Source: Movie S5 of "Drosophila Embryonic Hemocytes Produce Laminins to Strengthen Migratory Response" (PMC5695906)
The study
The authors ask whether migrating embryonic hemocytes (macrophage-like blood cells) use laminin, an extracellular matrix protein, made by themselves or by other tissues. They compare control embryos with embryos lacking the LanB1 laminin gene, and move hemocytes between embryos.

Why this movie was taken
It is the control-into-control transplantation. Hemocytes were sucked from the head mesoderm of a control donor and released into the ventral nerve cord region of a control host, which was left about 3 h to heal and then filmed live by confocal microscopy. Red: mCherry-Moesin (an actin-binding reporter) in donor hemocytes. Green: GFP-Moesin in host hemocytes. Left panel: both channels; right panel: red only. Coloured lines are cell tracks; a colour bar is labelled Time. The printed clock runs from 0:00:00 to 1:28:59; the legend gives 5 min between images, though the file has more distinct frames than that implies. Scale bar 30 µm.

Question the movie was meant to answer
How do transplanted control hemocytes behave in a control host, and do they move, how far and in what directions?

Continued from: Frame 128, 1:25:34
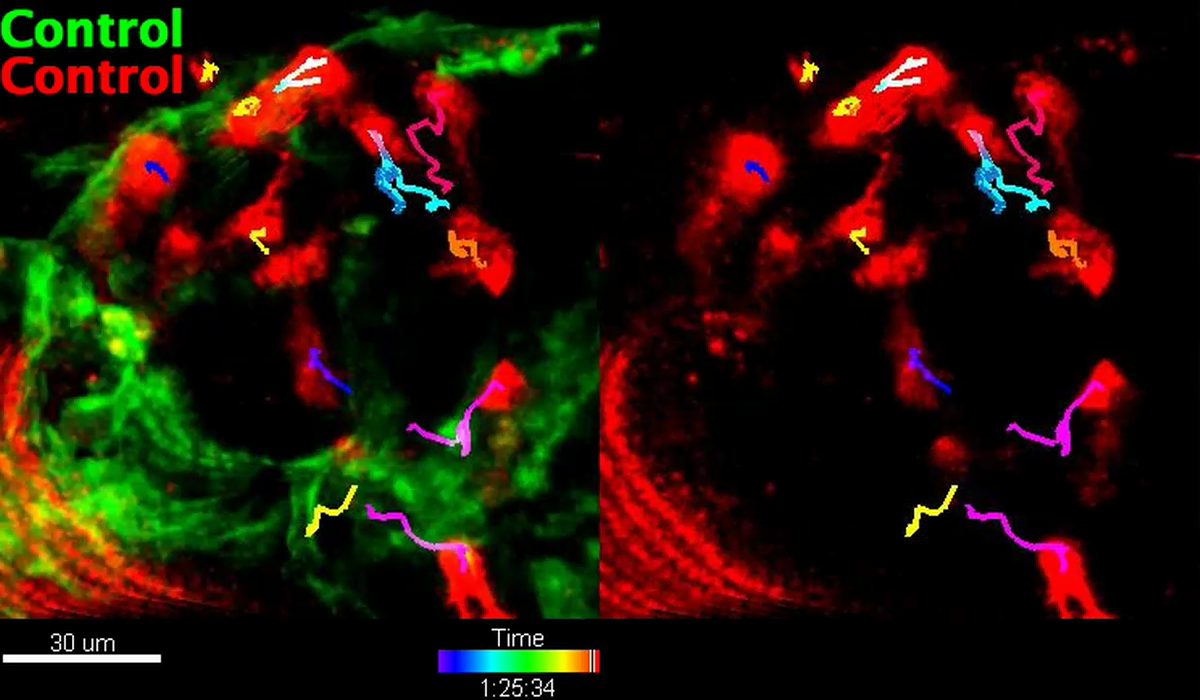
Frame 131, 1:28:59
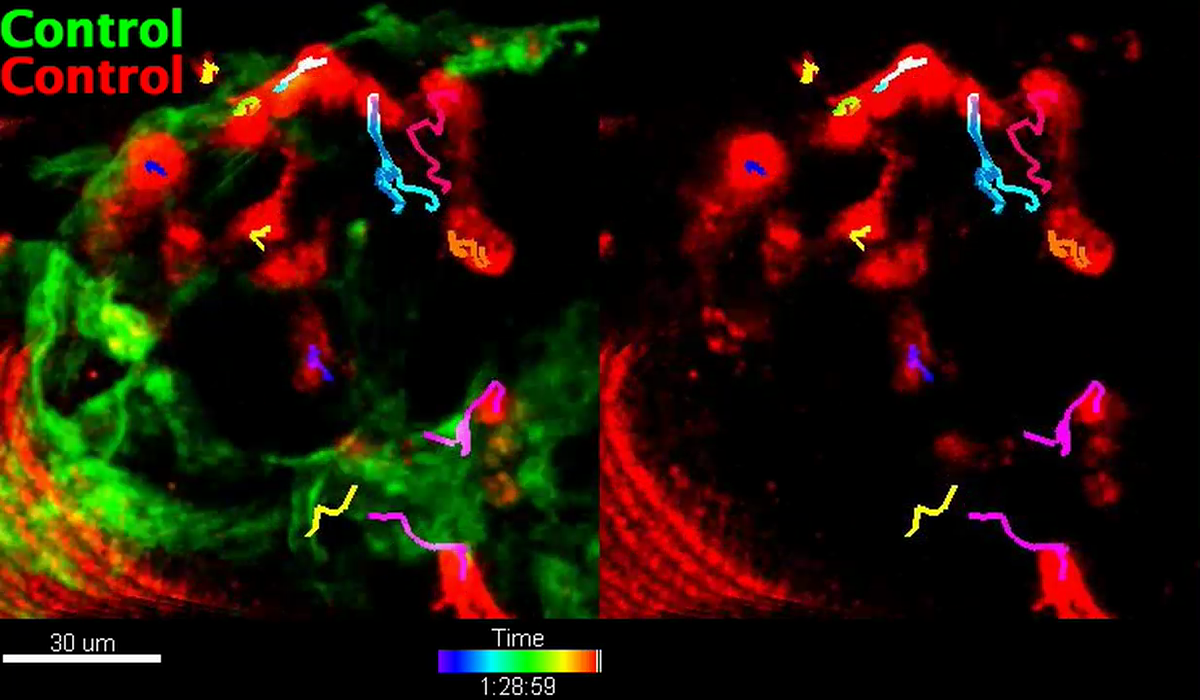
The donor hemocytes are still migrating as the movie ends. The interior runner advances another 6-7 µm, about 2 µm/min, and its mCherry-Moesin signal now joins the paired marginal donors. It first backed along its outward path but has since left it, ending about 14 µm from where it began and against other donors rather than apart from them. The marginal pair narrows between its two lobes, possibly two cells parting. The vacuolated donor reverses again, its track hooking back 4-5 µm as its body shrinks and dims, probably slipping deeper or under host cells. Round donor-positive spots below it overlap GFP-Moesin; they were present before it arrived, so uptake by hosts is possible but unproven.

The pronged donor fills in to a wedge. Host hemocytes draw the small interior cell into a thin strand and let the bridge along the dark space part again.

Over 89 min, control donors move in bursts of roughly 1-3 µm/min, with pauses and reversals but no shared heading, while several barely travel. Transfer therefore preserves motility, giving a baseline for LanB1 mutants; this movie alone cannot show whose laminin supports it.

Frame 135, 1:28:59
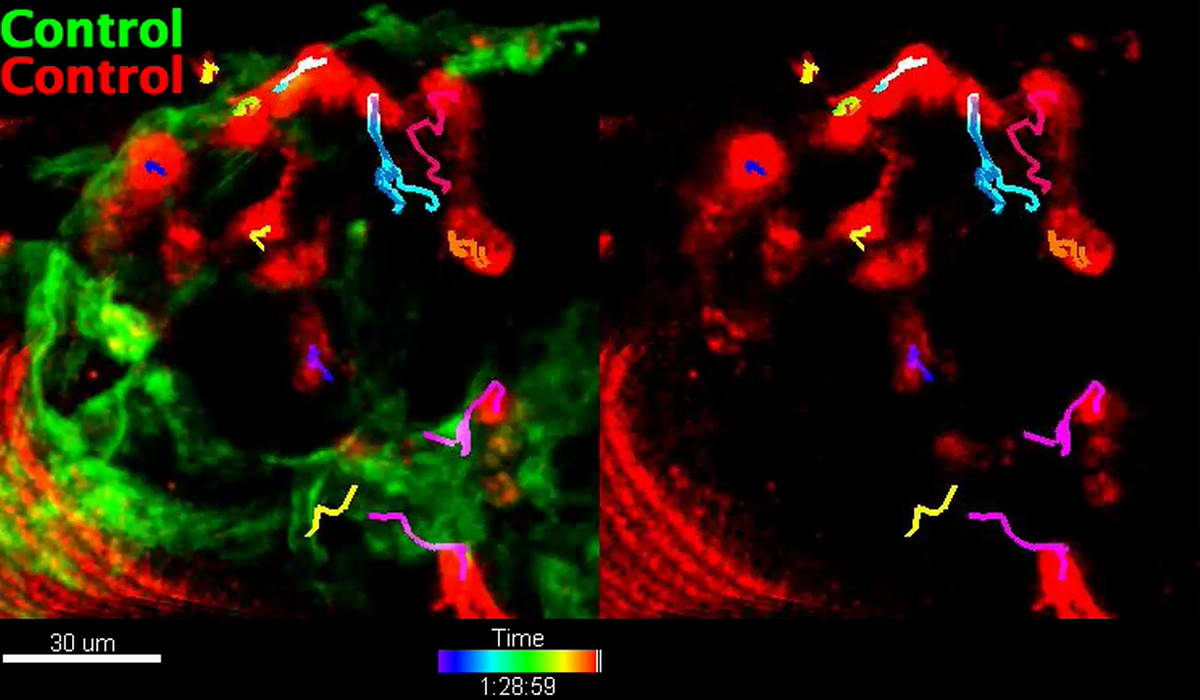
The hemocytes show no further behaviour here: the clock stays at 1:28:59 and every donor and host outline repeats, so this is the last time point held, not cells coming to rest. Donors that were covering several microns per step would not all stop at once.

Several outcomes are therefore left open. The interior runner's mCherry-Moesin signal is joined to that of the paired marginal donors, but whether they would adhere or part again is unknown. The donor spots inside the rounded marginal host cell persist beside its GFP-Moesin, still compatible with engulfed material or an overlapping fragment. The track of the lowest donor stops short in the host network, but donor signal lies about 8 µm beyond its end. That signal was diffuse around the track end half an hour earlier and has since condensed and drifted away from it, so the cell probably went on moving among the host cells and its track gives only a minimum for its travel. The baseline stands: transplanted control hemocytes remain motile, but unevenly and without a common direction.

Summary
Hemocytes crawl by protruding actin-rich fronts, gripping matrix and contracting their rears. In other work, integrin adhesion to matrix such as laminin supports this. Transplanted control donors stayed alive and active throughout. A marginal donor moved from the first interval, about 20 µm by 0:10:16, releasing its tail, and was lost after 0:20:32; a compact donor that condensed about 9 µm farther on may be the same cell. From 0:20:32 a second donor ran about 18 µm inward, met other donors by 0:37:39, backed off about 10 µm between roughly 0:50 and 1:12, and from 1:18 crossed to the marginal donors. One of the donors it had met left the cluster and travelled about 18 µm toward the margin, mostly between 0:55 and 1:09. From about 0:34 donors near the lower host cells moved in bursts: one extended a process and then followed it, later turning away, while another became wedge-shaped and ended roughly 30 µm from its first tracked position. Other donors, including the large one at the margin and the central group, reshaped constantly but travelled only about 5-10 µm net. Host hemocytes meanwhile spread, contracted, and repeatedly broke and rebuilt a GFP-Moesin bridge around the dark interior space.

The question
Transplanted control hemocytes do move, in bursts of about 1-3 µm/min separated by pauses and reversals. Displacement is uneven, from about 5 µm to 20-30 µm. Headings include along the margin (0:10:16), inward (0:34:14), toward and along the host sheet (1:01:37), and toward the margin (1:11:53 and 1:28:59), with no common direction. The movie answers whether they move clearly, but how far and where only partly: older track segments disappear, at least one track stops while donor signal goes on, some donors merge or are lost, depth is projected, and this is one embryo. It sets a motile baseline but cannot show that laminin is needed or which cells supply it; that requires the LanB1 transplants.

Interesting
1. Donor hemocytes stay in contact for tens of minutes, part slowly, and the runner later joins other donors (0:37:39 to 1:28:59). In other work, repulsion follows within minutes when two migrating lamellae meet, but not on hitting a static cell [PMC4398973]; the runner's first partner was nearly static, which may explain the weak response. Moderately sure of the contacts, unsure of the cause. Test: image moving and static donor partners faster, with a microtubule reporter, and score repolarisation after contact.

2. mCherry-positive spots persist within a marginal host cell's outline from 0:00:00 to the end, varying in brightness, and similar spots lie in other host cells. The hosts may have engulfed donor debris from the transfer, but overlap, a live fragment or autofluorescence remain possible. Low confidence. Test: optical sections with a phagosome or lysosome marker, unlabelled-donor controls, and engulfment-receptor mutant hosts.

3. The host bridge breaks and re-forms along a similar path (formed by 0:06:51, broken by 0:30:48, thin at 0:34:14, broken at 0:37:39, back at 0:41-0:48, open from 0:51 to 1:08, back at 1:11:53, open again at 1:28:59). A persistent matrix track or tissue boundary may guide it. Fairly sure of the remodelling, speculative on the cause. Test: image tagged laminin or collagen IV with host cells, and cut the bridge by laser to measure tension.

